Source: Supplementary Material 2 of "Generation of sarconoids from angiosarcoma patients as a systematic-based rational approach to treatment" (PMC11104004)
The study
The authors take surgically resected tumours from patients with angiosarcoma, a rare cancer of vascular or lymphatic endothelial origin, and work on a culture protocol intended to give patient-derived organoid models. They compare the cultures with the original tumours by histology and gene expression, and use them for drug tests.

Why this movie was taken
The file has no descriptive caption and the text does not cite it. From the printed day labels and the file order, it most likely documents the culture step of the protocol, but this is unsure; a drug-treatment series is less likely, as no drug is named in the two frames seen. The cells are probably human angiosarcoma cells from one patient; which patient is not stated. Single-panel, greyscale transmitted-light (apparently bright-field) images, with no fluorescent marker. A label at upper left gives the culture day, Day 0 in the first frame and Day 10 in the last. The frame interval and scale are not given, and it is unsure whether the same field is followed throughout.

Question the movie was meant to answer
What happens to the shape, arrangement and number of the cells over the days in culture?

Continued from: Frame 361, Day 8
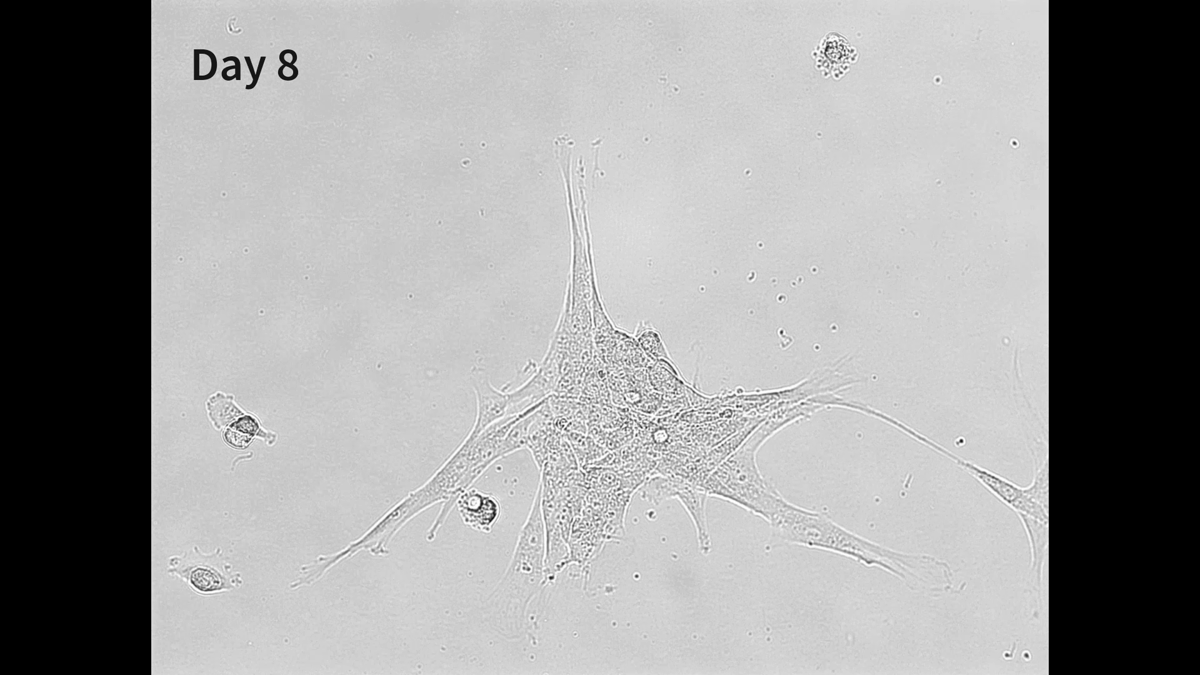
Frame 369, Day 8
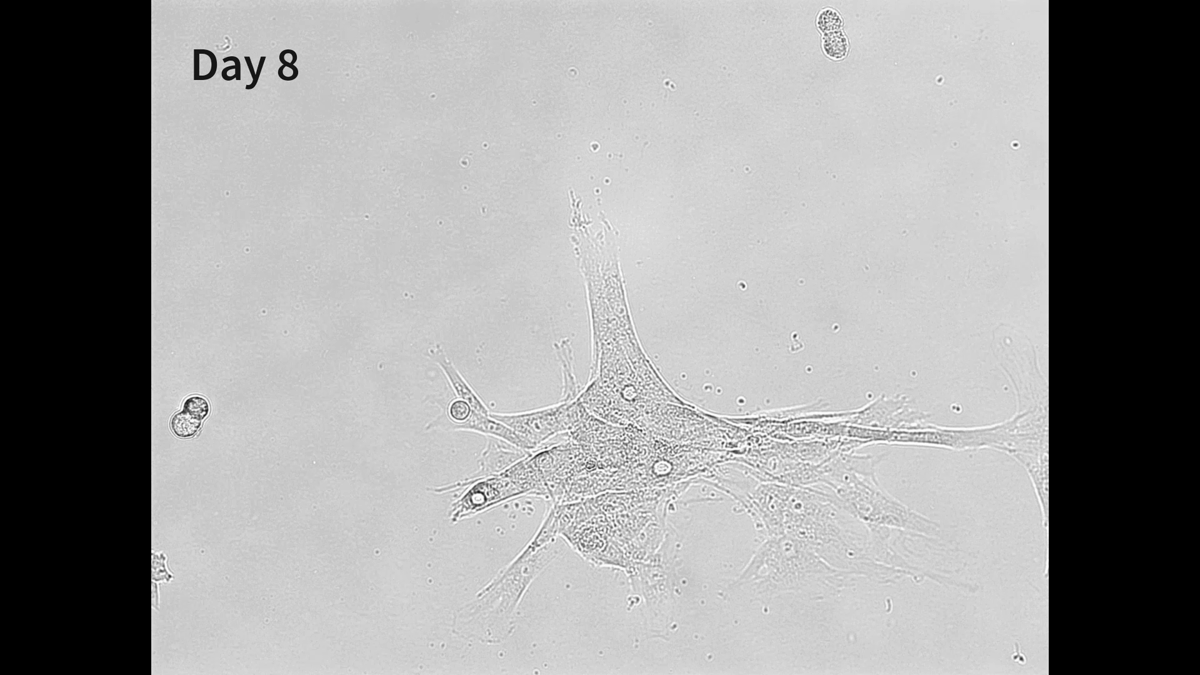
The cells are giving up part of their packing and gripping the substrate again, so the star-shaped aggregate reverses, as the earlier knots did. The rounded cells that bulged from its upper edge are no longer distinct, and that edge is now smooth and taut. On the lower right, the arm has opened into thin, broad, overlapping fans, while the tether beside it has thickened into a straight cable joined to the cell at the right. Adhesion and protrusion probably now outweigh contraction there, while actomyosin tension persists along the cable. The core stays granular and joined, so this is loosening, not dispersal; I called it a step toward an organoid too soon.

The dark, vacuole-bearing round cell is probably the elongated one now at the left arm's tip, which suggests reattachment rather than death, though engulfment is possible. Two isolated bodies now appear as smooth round pairs, but both had already looked two-lobed, so partners that round up together explain them better than division.

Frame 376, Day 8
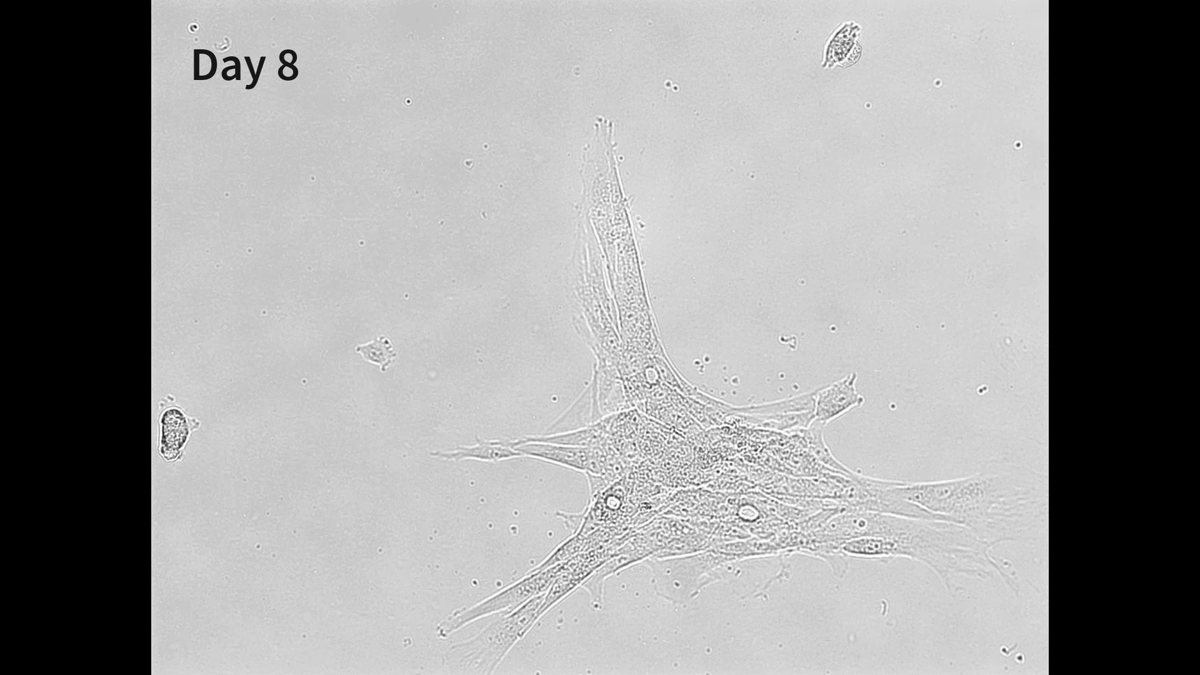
The cells are drawing their loosened fans back into a broad, shared body while anchoring it with longer arms. On the lower right, the gap between the granular lobe and the fans has closed, and cells there now lie side by side in parallel bands ending in thin, spreading fronts. The upper arm has lengthened and resolves into neighbouring elongated cells, and the lower left arm has stretched too. Traction at the tips, balanced by actomyosin pull through shared contacts, would probably produce this alignment, which looks flat rather than ball-like.

The cable to the cell at the right is lost, leaving a short stump with an angular cell at its end, so contact there probably failed under tension. The vacuole-bearing cell from the left arm has apparently been carried into the core, still intact.

The two isolated pairs have begun to change shape without separating into daughters, which further weakens division. A small angular cell on the left may have migrated in or detached.

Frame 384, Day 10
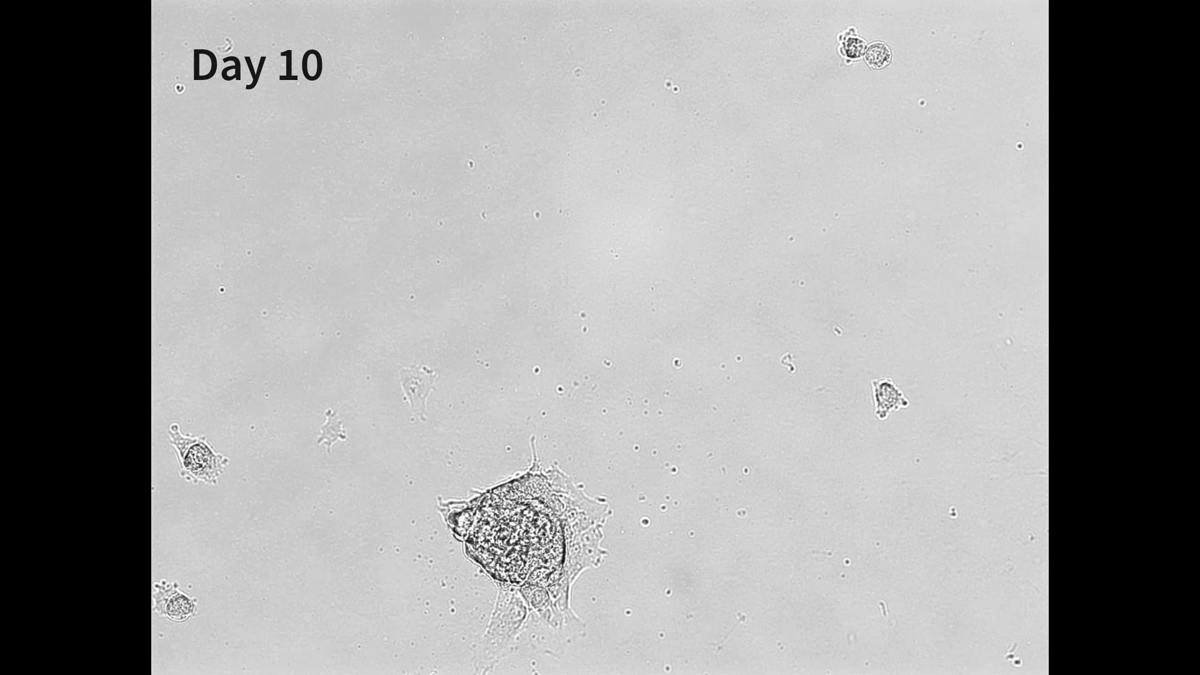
The cells have collapsed their spread, star-shaped network into one compact, rounded aggregate. Fixed debris still matches, and the isolated cells lie near their previous places, so this is the same field. The whole change fits within one recorded step, probably about five hours if the day labels mark even time, but its path is unseen. The long arms are gone, and a dense, granular body with a sharp contour now sits near the base of the former lower left arm. Its footprint is less than a third of the star's, and this with its contrast suggests stacked cells. Actomyosin tension through shared junctions probably overcame substrate adhesion, pulling the arms in, although some cells may have detached or died.

A thin skirt of flat cells and a few protrusions still anchor the mass, so it is an attached, organoid-like aggregate. My withdrawal of the "step toward an organoid" now looks too strong, though earlier compactions reversed and viability inside is unknown.

Several single cells remain outside, some rounded or blebbed; the angular one to the right may have been left behind. The aggregate can be explained by gathering existing cells, so proliferation remains unproven.

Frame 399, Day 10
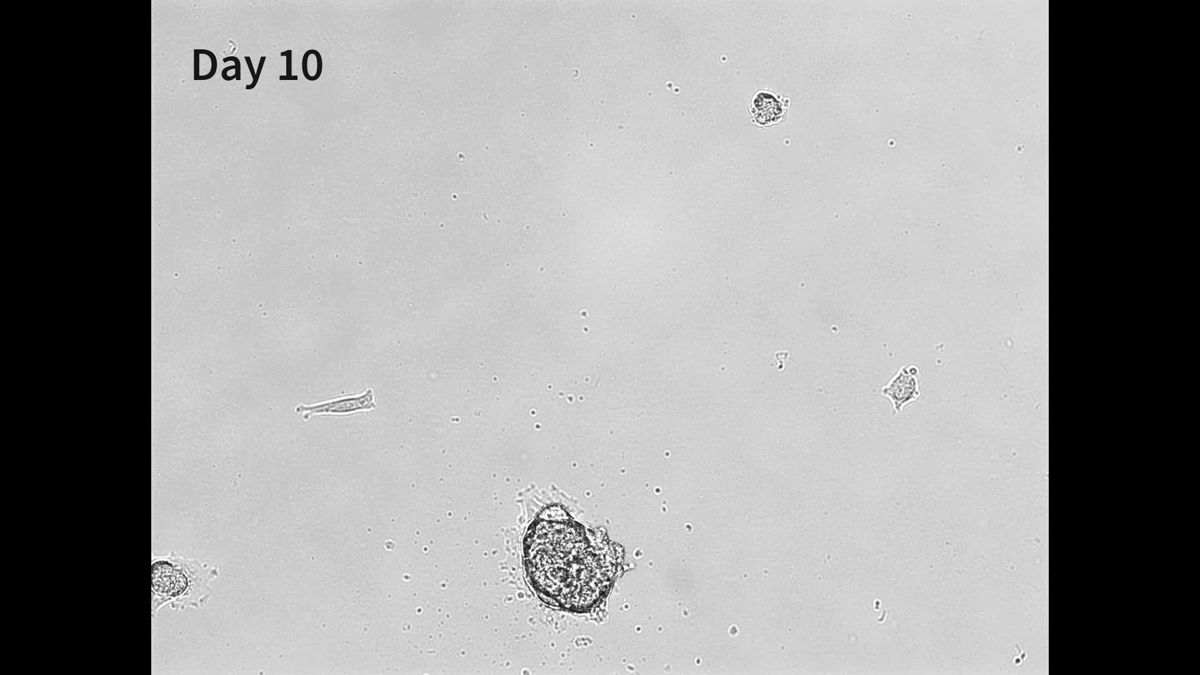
The aggregate is completing its compaction: cells of the thin skirt have been drawn in or lost, leaving a dense, ovoid body with a smooth, sharp edge. The broad flat cells narrow first to one side, then to a short, ragged fringe, probably retraction remnants and small protrusions. Cortical actomyosin tension and cell-cell adhesion probably now dominate over substrate grip, rounding the surface much as in other spheroids. The whole body has also shifted and perhaps turned, so its attachment is weaker but not clearly gone. Unlike earlier knots, this one has tightened rather than reopened, though the recorded steps are abrupt. A clear blister on its rim could be a vacuolated cell or fluid-filled space; a lumen cannot be claimed.

Single cells outside remain plastic: one at the left spread widely and is no longer recognisable, a spindle persists nearby, and the right-hand cell rounded, then regained points. The upper pair is now one rough body, which further weakens division. No growth in number is evident.

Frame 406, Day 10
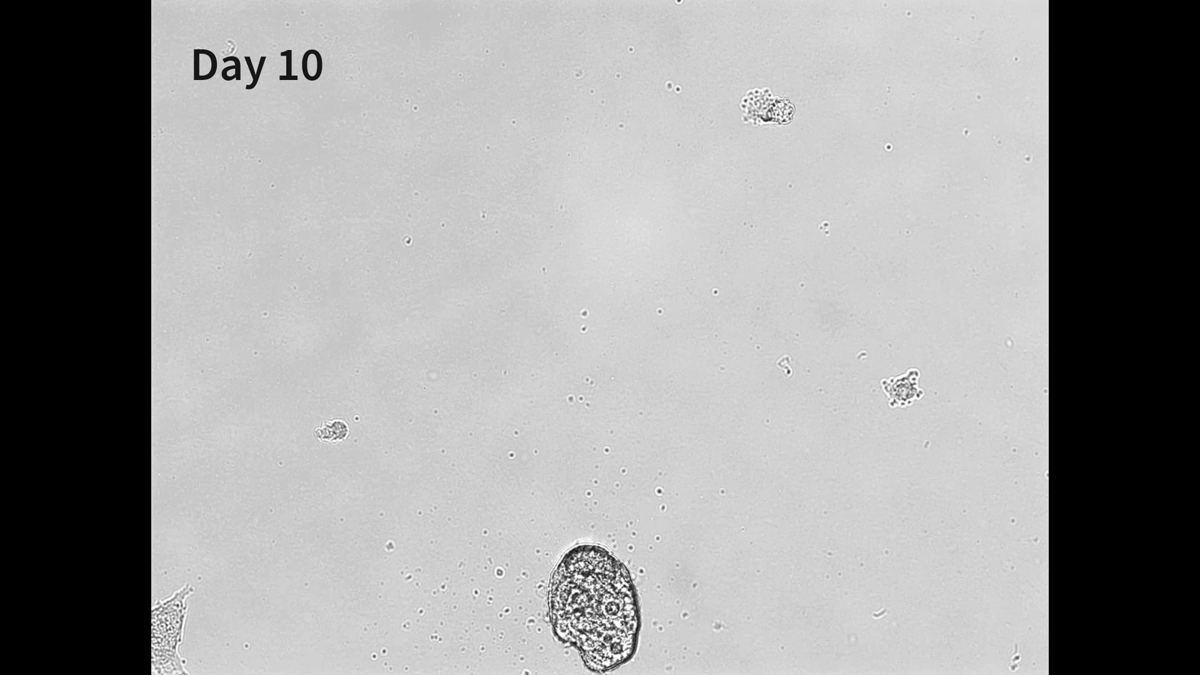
The aggregate has let go of its old footing and moved as one cohesive body. The ragged fringe is gone and its outline is now a smooth oval, while nearby fixed debris kept its place, so the shift is real. This supports my reading of the fringe as retraction remnants. Cell-cell adhesion and cortical actomyosin tension probably now dominate, although loose contact underneath is possible. The rim blister is no longer at the top; rotation or collapse could explain that. Several round, dark-rimmed vacuoles or cells are visible inside, and a lobe protrudes below, but neither shows a lumen or growth. The change fell within one recorded step, so its path is unseen.

Outside, the left spindle has apparently shrunk to a small granular body, and the upper and right cells carry clusters of blebs. Isolated cells may be dying without neighbour support, though blebbing reversed before. At the lower left edge, a broad flat body lies where a round one sat, so some cells probably still spread.

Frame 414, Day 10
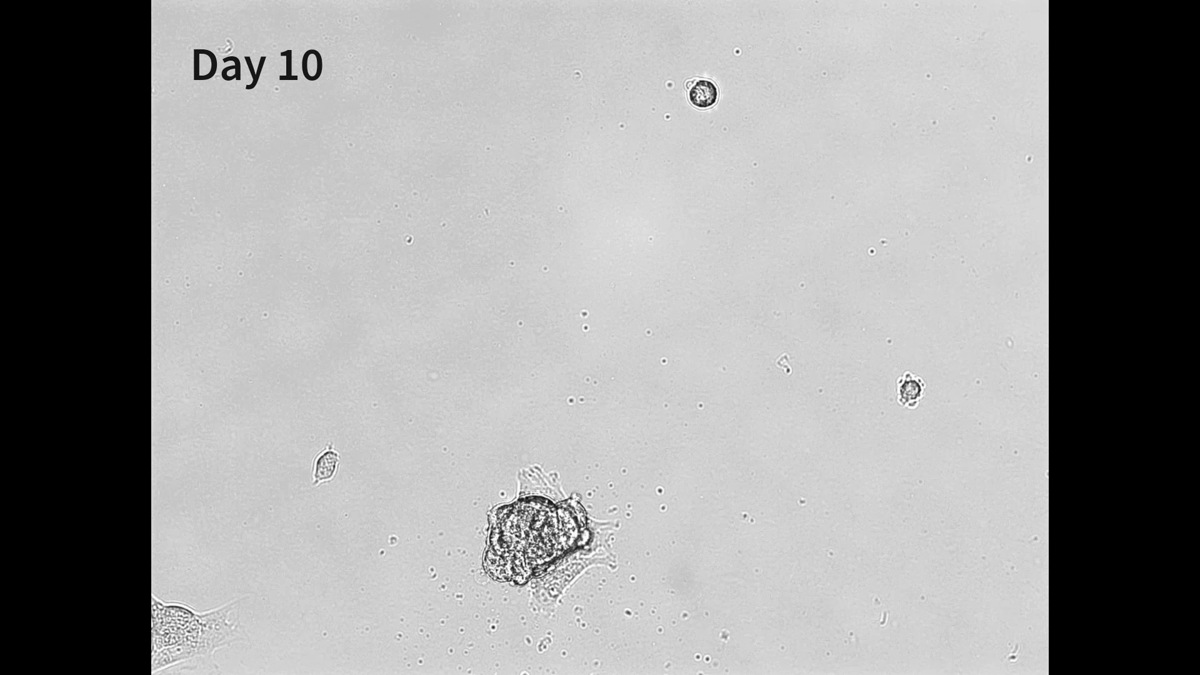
The aggregate has taken hold of the substrate again: its core stays compact while cells at its edge send out thin, flat fans with fingered tips, one at the top and others along the right and lower right. It has also moved back up and to the left past fixed debris, so its previous footing was not final. Integrin adhesion and actin-driven protrusion have probably returned at the rim, while junctions and cortical tension hold the core. The change fell in one recorded step, so whether the fans pulled the mass along is unknown. The smooth oval outline has become lobed, with rounded cells bulging, so my "completing its compaction" was too final.

Outside, the left granular body is probably the short, pointed cell now nearby, which argues against its death. The upper blebbed body is apparently now a smooth round ball, perhaps detached; the right cell has shrunk and still blebs. At the lower left edge, a domed cell or cluster extends a broad fan. Proliferation remains unproven.

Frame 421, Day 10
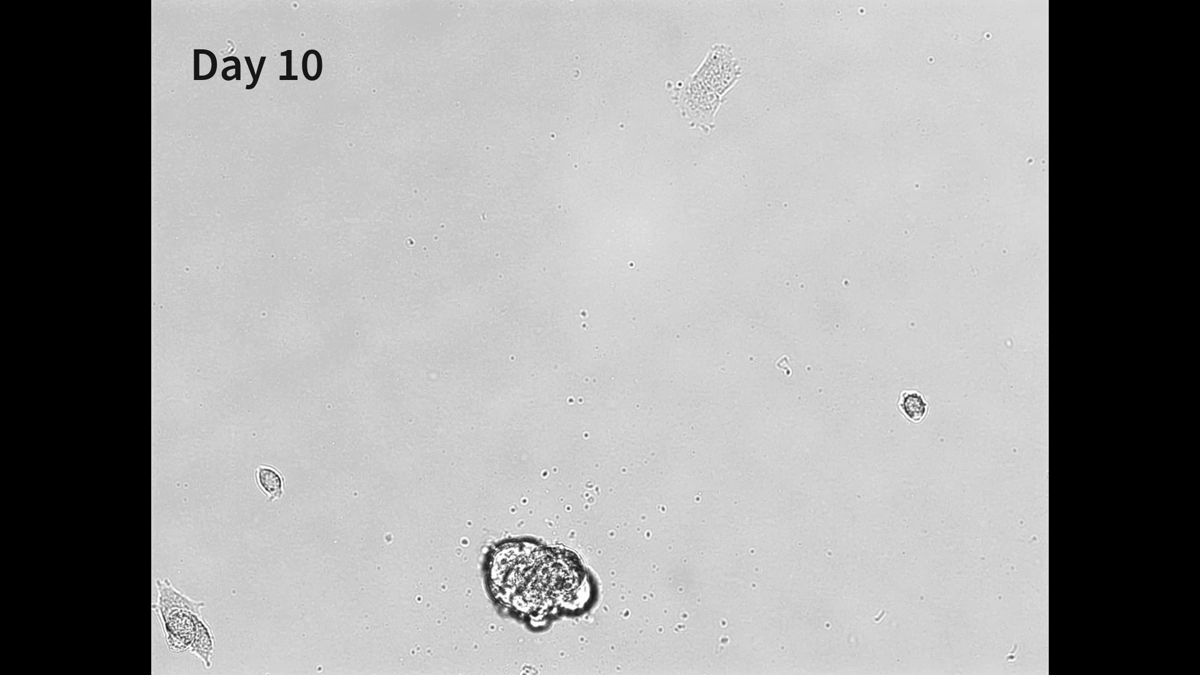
The aggregate has withdrawn its fans and rounded up again, so its grip on the substrate alternates with cortical contraction. The thin fringes are gone, the body lies lower past unmoved debris, and its edge is a thick, dark rim around a bright interior. Stronger actomyosin tension and cell-cell adhesion probably make it taller and more spheroidal, though a focus shift could deepen the rim. Small particles are scattered over its former site; they may be retraction remnants or shed fragments. A bright pocket at the lower right and a small bud below could be bulging cells, not proof of a lumen or growth.

Outside, the upper round ball has been replaced by a flat body with a line across its middle, apparently two joined cells. Mitosis is possible, but an earlier pair respreading fits too; either way, my "perhaps detached" was not lasting. The right cell has lost most of its blebs, which argues against irreversible death, and the left pointed cell has migrated outward. The change fell within one recorded step.

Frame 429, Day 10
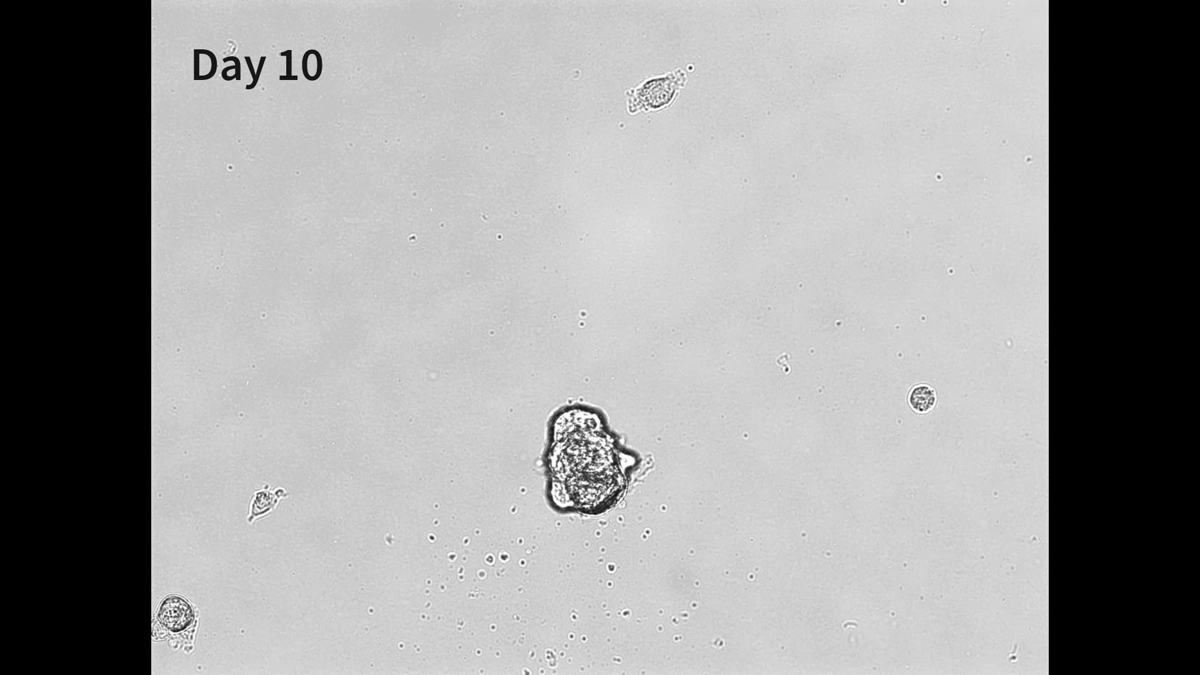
The aggregate is travelling as one cohesive body again, now keeping a single local foothold while the rest stays contracted. It has moved up and to the right past fixed debris and become taller than wide. Its thick, dark rim is smooth except for one pointed corner on the right, where a thin, ragged fringe reaches the substrate. Tension is probably concentrated at that adhesion, though the fringe could be either a new protrusion or a retracting tail. Particles lie over the site it left, which favours shed fragments or retraction remnants. Its footprint is about the same, so movement and reshaping, not growth, explain the change, all within one recorded step.

Outside, most cells have contracted too. The lower left cell has balled up above a ragged residue, and the right cell is now a smooth sphere; detachment, mitosis or stress could each do this. The upper two-part body has narrowed to one spindle with blebbed ends and no visible dividing line, which weakens my two-cell reading.

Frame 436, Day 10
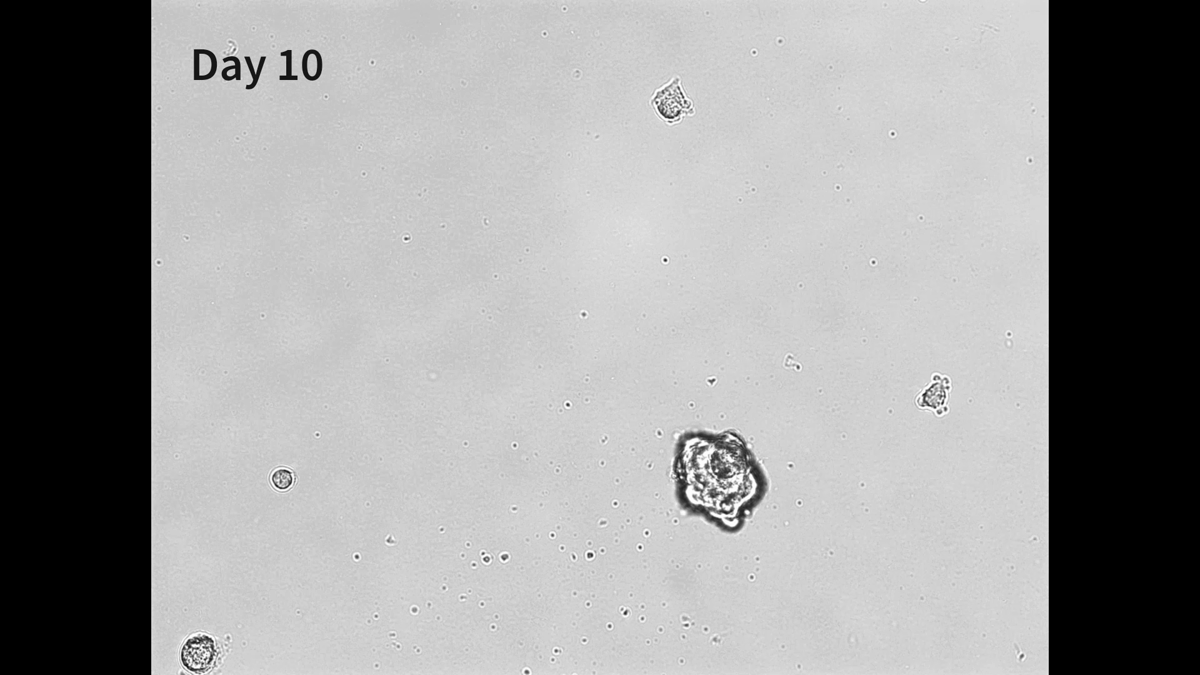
The aggregate has given up its single foothold and travelled as one body, landing beyond the place where the ragged fringe lay, while a persistent pair of particles near its old site kept their place. Moving toward that side fits adhesion there pulling it forward, favouring a leading protrusion over a retracting tail, but a weakly held body could also have drifted or rolled. No fringe remains, and the mass is now a stubby polygon with a thick, dark rim and rounded cell-like bulges. Cortical actomyosin tension and cell-cell adhesion probably hold it together. Its footprint is similar or slightly smaller, so growth is again not evident, and the path was unrecorded.

The single cells keep switching shape. The right sphere is angular and blebbed again, without a visible daughter, which argues against mitosis and lasting detachment. The left pointed cell has apparently rounded into a small ball, the upper spindle has contracted into an angular body, and the lower left ball has shifted off most of its residue, so it is probably loosely attached.

